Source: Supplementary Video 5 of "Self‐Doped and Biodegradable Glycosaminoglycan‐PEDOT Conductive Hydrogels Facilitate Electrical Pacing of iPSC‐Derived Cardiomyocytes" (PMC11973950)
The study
The authors make injectable hydrogels from glycosaminoglycans carrying side chains of the conductive polymer PEDOT. They seed cardiomyocyte monolayers on hydrogels with or without PEDOT and compare their activity at rest and under electrical stimulation.

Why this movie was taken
It shows the control hydrogel, HepK (heparin-based, no PEDOT), under stimulation. The cells are cardiomyocytes derived from human GCaMP-WTC-11 iPSCs, which express a green fluorescent calcium reporter (signal follows calcium). Both platinum wire electrodes lie in the hydrogel, 3 mm apart (horizontal configuration). Pulses: 6 V, 20 ms, 1 Hz. Single panel, widefield fluorescence, Tyrode buffer, 37 °C. The methods state 60 s recordings; no clock or scale bar is visible in the frames supplied, and the frame interval is not given. Many frames in the file are repeats. A matching baseline movie without stimulation is Video 6.

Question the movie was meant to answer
How does calcium fluorescence in the monolayer change over time under 1 Hz stimulation, and do all regions behave alike?

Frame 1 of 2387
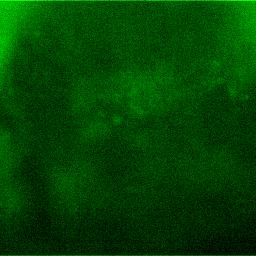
The living part of this system is a sheet of human iPSC-derived cardiomyocytes resting on HepK, a heparin hydrogel without the conductive polymer. In such cells, an action potential opens L-type calcium channels, and the entering calcium releases more from the sarcoplasmic reticulum through ryanodine receptors. GCaMP brightens as it binds this calcium, then dims as SERCA and the sodium-calcium exchanger clear it. Gap junctions can pass excitation between cells, so a well-coupled sheet should flash nearly together. Stem cell-derived cardiomyocytes also often beat unprompted. The experiment asks whether 1 Hz pulses, carried through the gel and buffer by ions alone, can depolarise enough cells to set the sheet's rhythm.

In this frame most of the sheet has modest GCaMP signal, with dim, blurred patches in the centre and toward one side. One frame cannot say whether these cells are resting, partway through a calcium transient or inactive, since all three could look like this. The patches may reflect thicker cell clusters, uneven reporter expression or locally higher calcium. The much brighter zones at two corners could be active or piled-up cells, but out-of-focus or scattered light is also possible. Only a rise and fall over time will separate calcium activity from this fixed background.

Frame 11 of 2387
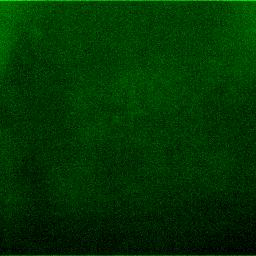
The cardiomyocytes are probably clearing calcium at the end of a beat. GCaMP signal falls in the central patches, in the patches along one side and in both bright corner zones, while the darker areas between them change much less. A drop in illumination or bleaching would also take most signal from the brightest areas, so this is not settled until the signal rises again. Most of the loss comes early and then slows. This would fit SERCA returning calcium to the sarcoplasmic reticulum and the sodium-calcium exchanger expelling the rest, with GCaMP's own calcium release also shaping the curve.

The first frame therefore probably caught cells partway through a transient, and the corners are not wholly fixed background, though some glow persists there. Separated regions dim over the same interval, as coupled or jointly paced cells would. With no upstroke or pulse marker seen, this beat could be stimulated or spontaneous.

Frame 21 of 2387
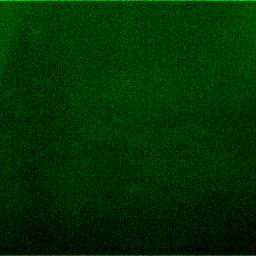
The sheet is probably settling toward its resting calcium level, in the slow tail of the decay. GCaMP signal falls a little further in the corner zones and central patches, mostly in the first part of the interval, and then nearly levels off. The central patches lose their outlines and merge into a diffuse glow. SERCA and the sodium-calcium exchanger would slow like this as cytosolic calcium runs low.

The patches fade into their surroundings, which a uniform proportional loss from dimmer light or bleaching would not produce, so a calcium decay is the better reading.

The corners remain brightest, so part of their signal is probably resting reporter fluorescence or scattered light. No region brightens again, so no new beat is seen. Without a frame interval, this cannot be read as a missed pulse.

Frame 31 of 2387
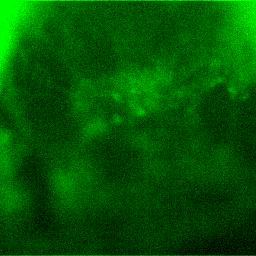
The cardiomyocytes fire a new beat, flooding their cytosol with calcium. After a quiet start, GCaMP signal climbs steeply in both corner zones, the central band and the patches along one side, then continues up more slowly. An action potential opening L-type channels and triggering ryanodine-receptor release would give this fast rise, with GCaMP's calcium binding probably slowing the approach to peak.

This recovery rules out bleaching as the main cause of the earlier dimming and strongly supports a calcium transient. The corners, now saturated in part, contain or receive light from active cells.

Separated regions rise within the same short window, as coupling or a shared pulse would produce, but no wave direction can be resolved. Small bright spots along the central band may be single cells or clumps. The dark gaps between patches brighten little, so they probably hold few, weakly expressing or less active cells. One upstroke cannot show whether the pulse or the cells' own pacemaking started it.

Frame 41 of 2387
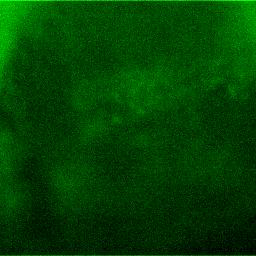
The cardiomyocytes have passed the peak of this beat and are clearing calcium again, so the sheet has now gone through a rise and a fall. GCaMP signal drops modestly at first and then more steeply, and roughly half of the transient remains at this frame. As channels close and release stops, SERCA and the sodium-calcium exchanger probably outpace calcium entry, with GCaMP's unbinding blurring the true rate. If the file evenly covers the stated 60 s, this interval lasts about a quarter of a second, which is plausible for relaxation at 37 °C.

The corner zones, central band and side patches dim together, so the regions agree in decay as well as upstroke, at this sampling. Clipping in the corners near the peak hides their true amplitude. A few spots in the central band stay visible while neighbouring spots fade. They lose nearly the same fraction of their signal as the cells around them, so they probably hold more reporter or sit in better focus, and slower clearance is not needed to explain them.

Calcium stands almost where it stood in the first frame, in the same phase of decay, which already suggests a cycle of about 40 frames, close to 1 s on the 60 s assumption. Whether pulses or the cells' own pacemaking set it is not shown by this movie alone.

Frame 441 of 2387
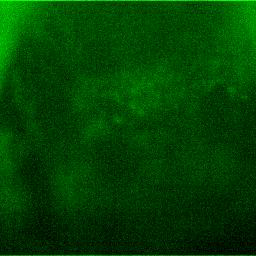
The cardiomyocytes are still beating as a group, with no visible loss of calcium cycling since the earlier beat. GCaMP signal is again partway down the decay, with the same central band, side patches and corner zones active. In the latest cycle, calcium falls to a quiet level, rises steeply in all these regions within one short window, then declines more slowly, as brief channel-gated release and slower clearance would produce. No extra beat interrupts the quiet phase.

The cycle repeats every 40 frames. If the file evenly spans 60 s, that is close to 1 s, matching the pulse rate. In Video 6, the unstimulated recording of what appears to be the same field, the cells fire in pairs about half a second apart, with a pair only every 4.5 to 5 s. Single beats at 1 Hz are a different rhythm, so capture by pulses carried ionically through HepK and buffer is now the likely explanation, though no pulse marker shows it directly.

Most of the corner signal follows calcium, leaving a small resting glow. The sheet has begun to draw away beside the brighter corner: a thin strand of cells separates from the corner glow, and a dark strip opens between them. The central spots barely move, so this is local and not a drift of the whole field.

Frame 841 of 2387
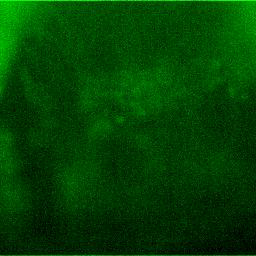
The cardiomyocytes are holding a steady, collective rhythm, and their calcium stores still refill between beats. GCaMP signal has returned to almost the same point in the decay after 400 frames, which fits ten cycles of 40 frames with hardly any timing error. That regularity strengthens the case for capture by the 1 Hz pulses, since the unstimulated cells of Video 6 fire in widely spaced pairs.

In the latest beat, the corner zones, central band, side patches and the strand of cells near one corner all go from quiet to peak in about 0.2 s or less, on the 60 s assumption. They then take more than twice as long to dim, so the sampled active regions still agree, with no sign of a skipped beat.

The main change is mechanical. The strand beside the brighter corner has moved toward the centre by about 4% of the field width, and the dark gap between it and the corner has widened and darkened. Patches just beyond it move inward by about 1 to 2%, the central spots less, and cells on the far side barely move. This graded motion looks like the sheet pulling in from a freed or loosely held edge. Repeated contraction is a likely driver, but gel deformation could do the same.

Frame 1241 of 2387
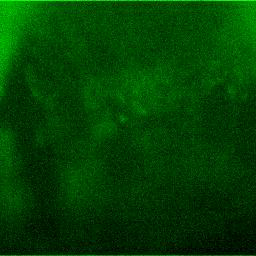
The cardiomyocytes keep beating together at the same rate, and each beat still ends in near-complete calcium clearance. In the latest cycle, GCaMP signal falls to a quiet baseline, begins to lift in the bright corner, then rises to its peak over about 0.2 s or less in both corners, the central band, the side patches and the thin strand before decaying. No region visibly skips or lags at this sampling.

The beat sits at almost the same phase as 400 frames ago, so the period stays at 40 frames. Two beats early in this interval, near frames 915 and 955, come a few hundredths of a second late in every region, and then the original timing returns. Such a small shared delay could come from the pulse-to-beat latency or from camera timing, and this movie cannot tell which.

The sheet's edge keeps moving inward, but more slowly: the strand advances by about 1.5% of the field width, less than half the previous step, and the gap behind it darkens further. Patches beyond it follow by about 1%, while cells on the far side hardly move. This supports continuing compaction of the sheet or local gel deformation.

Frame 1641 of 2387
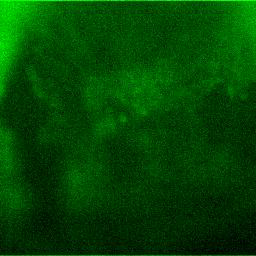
The cardiomyocytes keep up a collective beat at one cycle per 40 frames, with no clear loss of calcium release or clearance. GCaMP signal falls to a quiet baseline, then the corner zones, central band, strand and side patches all light up together in about 0.2 s or less and fade more slowly. No active region drops out. Gaps between them still brighten little, but they show no separate rhythm.

The beat now falls slightly earlier in its decay than 400 frames ago, and the bright corner no longer lifts ahead of the main rise. This comes from a single step and not a gradual drift: near frame 1350 every region begins to fire a few hundredths of a second later, and the new timing then holds beat after beat. The lower sampled peak that follows can come from where the exposures fall on the upstroke, so it is not evidence of weaker calcium release. A longer delay after each pulse or a shift in camera timing could cause the step. The period does not change.

The strand moves inward by about another 1.5% of the field width, and the patches beside it by about 0.5%. The sheet is therefore still compacting or being pulled in near this edge, though its inner cells are slowing.

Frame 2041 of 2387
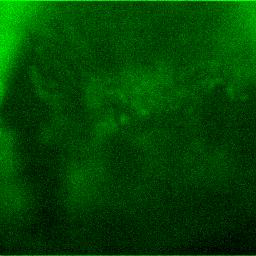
The cardiomyocytes are still beating as one group late in the recording, and their calcium stores still refill between beats. GCaMP signal fades to a near-uniform baseline, stays there, then jumps in the corner zones, central band, strand and side patches within about 0.2 s before decaying more slowly. These regions share timing but differ in brightness, which could reflect cell density, reporter level or focus as much as calcium release.

The upstroke holds the same timing as 400 frames ago, with no skipped or extra beat in between. The field is marginally dimmer because its resting level has slipped slightly, by a similar amount in most regions, while the size of each transient is kept. Bleaching or background light would explain that better than failing calcium release. Such a steady clock fits 1 Hz capture, and the unstimulated cells of Video 6 do not show it.

The strand moves inward by a little under 1% of the field width, so the sheet's edge is still withdrawing, though more slowly, and the dark gap behind it persists. Far-side cells barely move and the central spot little. This favours local compaction or gel deformation over whole-field drift, although neither cause is shown directly.

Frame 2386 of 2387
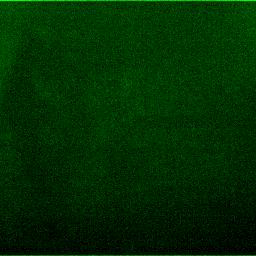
The cardiomyocytes end the recording in the quiet phase between beats, with cytosolic calcium low in all the active regions. In the last complete transient, GCaMP signal jumps from baseline within about 0.2 s in both corner zones, the central band, the strand and the side patches. It has mostly gone about 20 frames after the peak and then stays low, as brief release followed by SERCA and exchanger clearance would give.

The decay reached at the previous frame recurs almost exactly 320 frames later, which fits eight cycles of 40 frames. The dark current frame is therefore a later phase of the cycle, not a failed beat. The file stops before the next upstroke.

The trace of corner glow is as low as in any quiet phase, so it is probably resting reporter or scattered light and not the start of a rise. The strand has barely moved, so the withdrawal of the sheet's edge has nearly stopped, with the gap still open. Active regions share timing throughout the sampled beats. This regular 1 Hz rhythm, unlike the sparse paired beats of Video 6, points to capture by the pulses, though no pulse marker confirms it.

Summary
Human iPSC-derived cardiomyocytes on HepK cycle calcium as one group throughout the recording. In such cells, an action potential opens L-type channels, ryanodine receptors release stored calcium, and SERCA and the sodium-calcium exchanger clear it (L-type entry, ryanodine-receptor release and SERCA reuptake shown in such cells in PMC3069979); GCaMP reports the result. Frame 1 catches a decaying transient, which fades by about frame 21. A new upstroke follows near frame 31 and is falling again by frame 41. In each beat, active regions reach peak within about eight frames and lose most signal about 20 frames after it.

The recording holds 59 upstrokes, 40 frames apart on average, with no gap or extra beat in any region measured. If the file evenly spans 60 s, that is close to 1 s per beat, with a rise of about 0.2 s or less and clearance lasting about half a second. The last upstroke comes near frame 2350, and frame 2386 is quiet. The size of the whole-field transient hardly changes from start to end. Meanwhile the sheet pulls away beside one bright corner and a dark gap opens there.

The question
Calcium rises and falls regularly at about 1 Hz, assuming 60 s, and does not fail. Both corners, the central band, the strand and the side patches fire together on every beat; half-rise times over most of the sheet agree to about 0.03 s, too close to resolve a wave at roughly 0.1 s per exposure. The regions differ in brightness, and clipping hides the corner peak. The dark gaps change little but follow the same rhythm, which scattered light could also produce. Without stimulation, in Video 6, what appears to be the same field fires in pairs about half a second apart, one pair every 4.5 to 5 s. Replacement of that pattern by single beats at 1 Hz strongly supports capture through HepK and buffer without PEDOT. A pulse marker would be needed to prove it beat by beat.

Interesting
First, the edge of the sheet withdraws from the bright corner. The strand of cells there moves inward by about 8% of the field width between frames 433 and 2313, quickly at first and then slowly. Nearby patches move less and far-side cells hardly at all. In Video 6 the sampled patches shifted by about 0.5% or less. More frequent contraction may be compacting the sheet or deforming the gel; I am confident of the motion, not its cause. Beads in the gel, with and without a myosin inhibitor such as blebbistatin, would test this.

Second, separated regions fire together across dim gaps. Weakly expressing cells may bridge them, or the field may excite each region directly. Regions also fire together in the unstimulated pairs of Video 6, which favours coupling, but I am unsure. Faster voltage imaging, a gap-junction blocker and local point pacing could distinguish these.

Third, the beats shift a few hundredths of a second later twice: briefly near frames 915 to 955, then from about frame 1350 to the end, in all regions at once. A longer pulse-to-beat delay, for instance from weaker drive at the cells, or a camera timing change could explain it; confidence in the cause is low. Recording the pulse on the same clock, with a step in voltage to vary the delay, would test it.

